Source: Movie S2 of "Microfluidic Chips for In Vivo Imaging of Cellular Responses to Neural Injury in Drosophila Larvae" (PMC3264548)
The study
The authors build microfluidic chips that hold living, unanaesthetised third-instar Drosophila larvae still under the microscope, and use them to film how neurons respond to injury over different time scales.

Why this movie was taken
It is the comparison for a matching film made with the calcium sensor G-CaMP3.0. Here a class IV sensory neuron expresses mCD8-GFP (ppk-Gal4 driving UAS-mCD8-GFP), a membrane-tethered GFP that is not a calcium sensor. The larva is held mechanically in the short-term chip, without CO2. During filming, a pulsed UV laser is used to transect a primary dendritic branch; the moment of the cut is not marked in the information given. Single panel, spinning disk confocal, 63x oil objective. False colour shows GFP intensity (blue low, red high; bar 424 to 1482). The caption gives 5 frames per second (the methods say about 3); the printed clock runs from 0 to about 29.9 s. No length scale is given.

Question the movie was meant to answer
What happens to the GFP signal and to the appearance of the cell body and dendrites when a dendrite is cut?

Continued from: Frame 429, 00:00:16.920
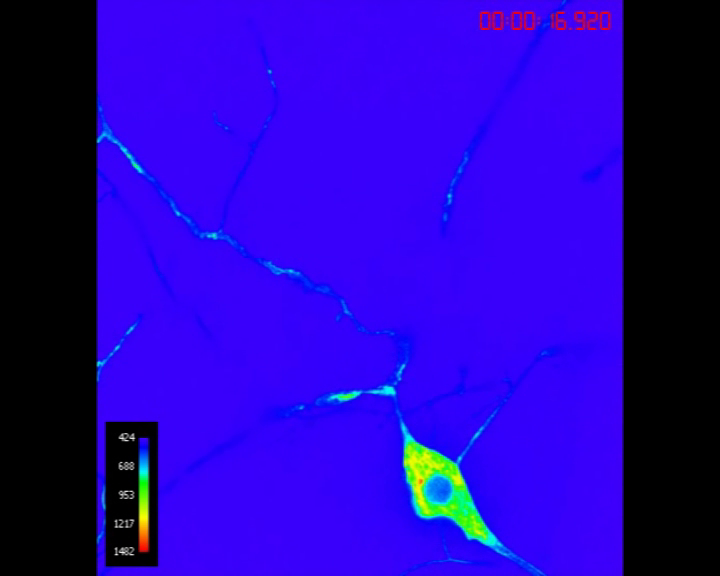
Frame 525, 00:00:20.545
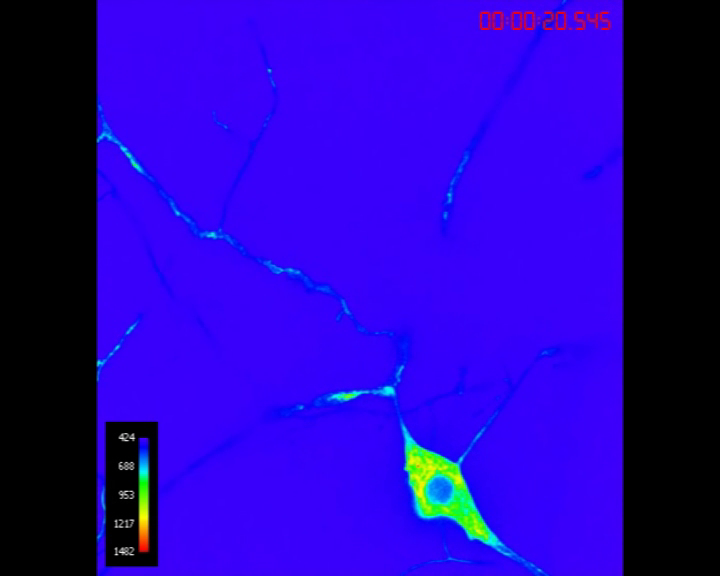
The soma's movement away from the wound ends and just begins to reverse, so the neuron has found a new mechanical balance. The nucleus advances barely at all until about 18 seconds, then eases back very slightly, while the stem dendrite keeps its recovered length and its join to the fork. Muscle tone or internal pressure has probably levelled off.

In the soma, the bright mCD8-GFP spot on the flank beside the nucleus grows stronger and elongates for about a second, then fades by about 19 seconds while the surrounding cytoplasm dims only slightly. A membrane-rich organelle, perhaps Golgi or an endosome, probably passed through the confocal plane; a calcium reading is ruled out by the marker.

The gap, severed piece and spindle hold their places, and the stump loses a little signal. The spots near the severed piece's cut end remain distinct. About 17 seconds after the laser hit, neither end shows rapid retraction and the soma does not swell, though slower degeneration or repair could still follow.

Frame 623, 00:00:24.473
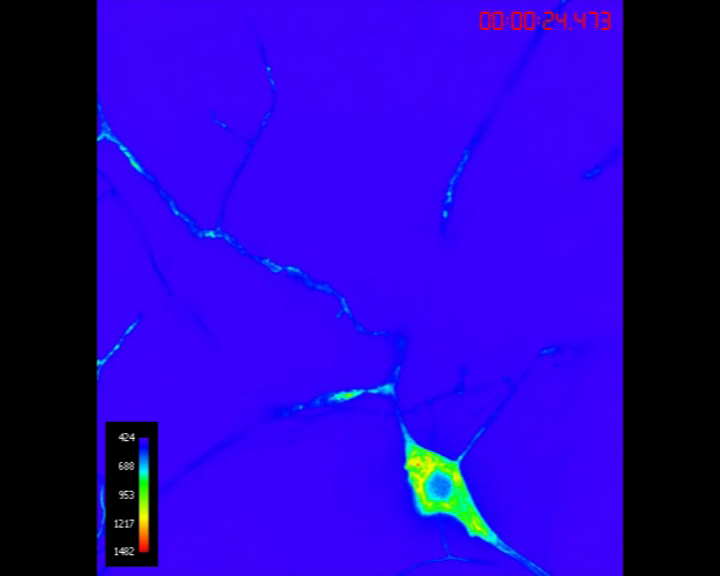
The soma is easing back toward the wound: over these four seconds its nucleus returns by about a tenth of a nuclear diameter. The fork and the fine branch beyond the soma shift a little the same way. A small, partial return fits the elasticity of the body wall as muscle tone or internal pressure changes, better than the cut dendrite pulling on its cell body.

The stump and fork gradually lose mCD8-GFP signal and look thinner. Tilt out of the confocal plane is likely, because the stem dendrite and the dendrite on the soma's other shoulder dim too, though slow membrane loss or bleaching could add to it. In the soma, the profile shrinks slightly, the nucleus becomes more angular and bright spots cluster on the wound-facing side, probably a shallower slice through perinuclear membranes and organelles.

The severed piece becomes more beaded near its cut end, with its spots brighter against the membrane between them. The piece keeps its signal, so this is local gathering of membrane or sharper focus, not loss of the branch. About 21 seconds after the laser hit, the soma shows no swelling or delayed rise.

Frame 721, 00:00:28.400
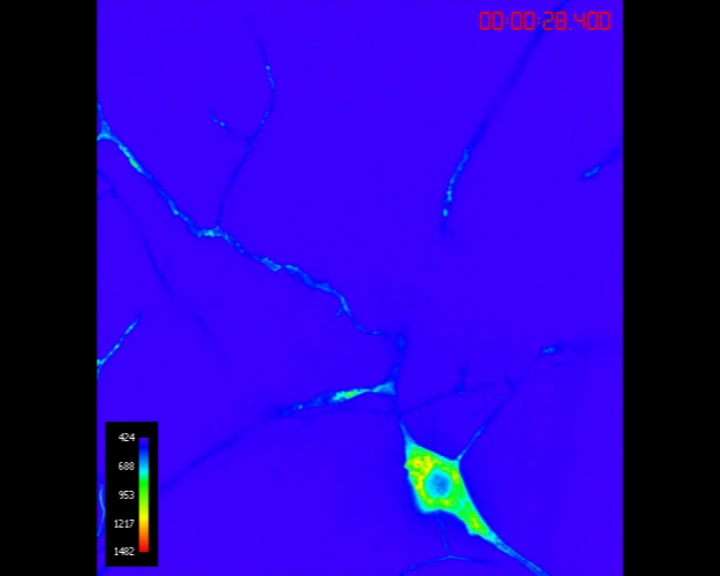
The neuron stays near mechanical rest, with its soma easing very slightly farther back toward the wound. Over these four seconds the nucleus and lower edge of the cell body shift by only a small amount, while the severed piece and long side dendrite hold their places, consistent with slow elastic return of the body wall.

The fork and stem dendrite lose a little more mCD8-GFP signal, yet a fine twig on a branch of the long side dendrite becomes visibly joined to its parent. Dimming in one place and sharpening in another points to a gentle tilt through the confocal plane, although local bleaching or membrane loss could add to it. The soma's profile also becomes smaller and its nucleus less dark, again as expected of a shallower slice. The stump is now faint and the gap beyond the upper branch point remains empty.

The severed piece stays beaded near its cut end, and the long side dendrite is dotted as well. About 25 seconds after the laser hit, the side dendrite's spindle has not clearly grown and the soma has neither swollen nor brightened again. This marker cannot show whether calcium rose.

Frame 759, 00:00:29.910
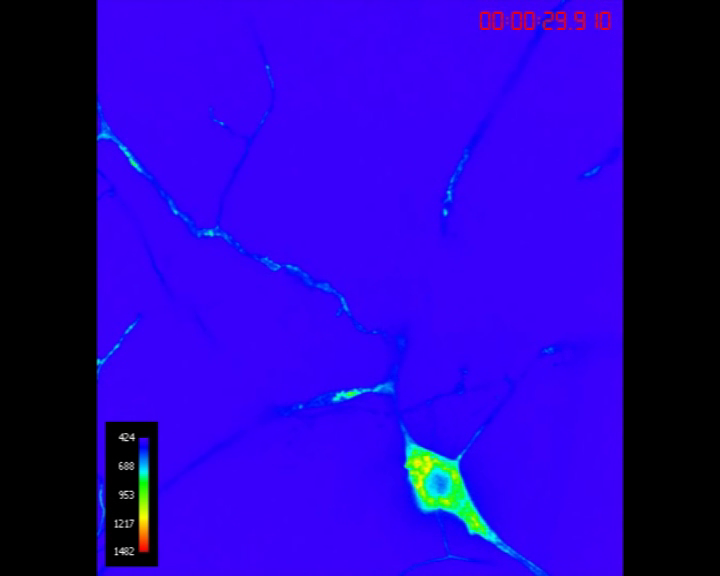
The neuron ends the film close to rest, with no clear new event over these 1.5 seconds. The soma is still easing very slowly toward the wound, and the fork, stem and soma dim only slightly more, so the gentle tilt and bleaching seem to be tailing off rather than finished. The bright perinuclear spots flicker but stay on the wound-facing side, and the stump, beaded severed piece and spindle hold. The soma's size and brightness are again close to those before the laser.

The film's answer is that mCD8-GFP is lost lastingly at and near the cut, while the soma brightens only modestly. Its rise of about a quarter around the nucleus came within 0.3 to 0.6 seconds, together with a larger, clearer slice through the cell, and has since faded. Movement and focus can therefore raise a soma reading, but not by much and not with a build-up over seconds. A larger rise, spreading and building through the soma in the matching G-CaMP film, would be better explained by calcium. Calcium entry here remains invisible, as do resealing and the slower dendrite degeneration or regrowth known over hours to days from other work.

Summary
This class IV nociceptor carries mCD8-GFP in its plasma membrane and internal membranes, so the signal reports membrane and shape, not calcium. For about 3 s the neuron looks stable and uninjured. A probable laser flash at 3.3 s strikes the primary dendrite; by 3.6 s a stretch has lost its signal, and the upper branch point has lost most of its own, leaving the lower fork attached to the soma. The tissue jumps at the same moment: the fork and nucleus come about a fifth closer together, and the soma presents a much larger slice whose perinuclear cytoplasm is about a quarter brighter by 3.6 s. From 5 to 12 s, bright membrane moves out from the fork into its side dendrite and gathers into a spindle that persists. From about 13.3 to 18 s the soma moves away from the wound, quickly and then ever more slowly, until its distance from the fork matches the value before injury; it then eases back slightly. Its size and brightness also return close to their starting values. Body-wall contraction and release, seen partly as a change in depth, is the likeliest cause.

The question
After the cut, mCD8-GFP is lost at the wound, leaving an empty gap of about three nuclear diameters, and the stump turns spotty by 6.3 s and fades. The gap persists to 29.9 s, with no membrane visible across it. The severed piece shows a small outward recoil in its first few seconds, then slow creep, and grows more beaded near its cut end. The soma is not perfectly constant: its signal steps up within 0.3 to 0.6 s as a deeper slice comes into view, then falls slowly through the film by tilt and bleaching. In the matching G-CaMP film, the brightest part of the soma more than doubles over background and takes about 1.4 s to peak; the same measure here rises by about a third. The control therefore supports a calcium origin for most of that larger rise, but shows that movement can contribute. Other work finds a 4 to 5 fold soma calcium rise after dendrite cutting in these neurons (PMC11379402). The movie is one cell in one plane for about 26.6 s after injury, and cannot show calcium, resealing or later degeneration.

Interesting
First, the lower side dendrite gains nearly half again as much signal as bright features travel outward from the fork past fixed marks, then collect as a spindle. Transported organelles, contents pushed outward by the contraction, or local swelling could do this; a tilt alone explains the brightening but not the travel. The movement is fairly certain, its cause is not. Volumetric imaging with cytosolic, organelle and membrane markers would distinguish them.

Second, the soma and fork are drawn together at the laser hit and regain their spacing about 13 s later, while the dendrites mostly hold. The cell body may be less firmly anchored than its dendrites, which integrins attach to matrix in other work (PMC4391025). Imaging muscle and matrix alongside the neuron, with sham pulses beside the dendrite and uncut controls, would test whether the injury triggers a contraction.

Third, the severed piece becomes about twice as beaded between 6 and 28 s, and the long side dendrite, whose link to the stump passes through the damaged branch point, grows dotted too, while a dendrite on the soma's other shoulder shows no such trend. This may be early injury beading; confidence is low because focus changed. Z-stacks over hours would show whether it precedes fragmentation.

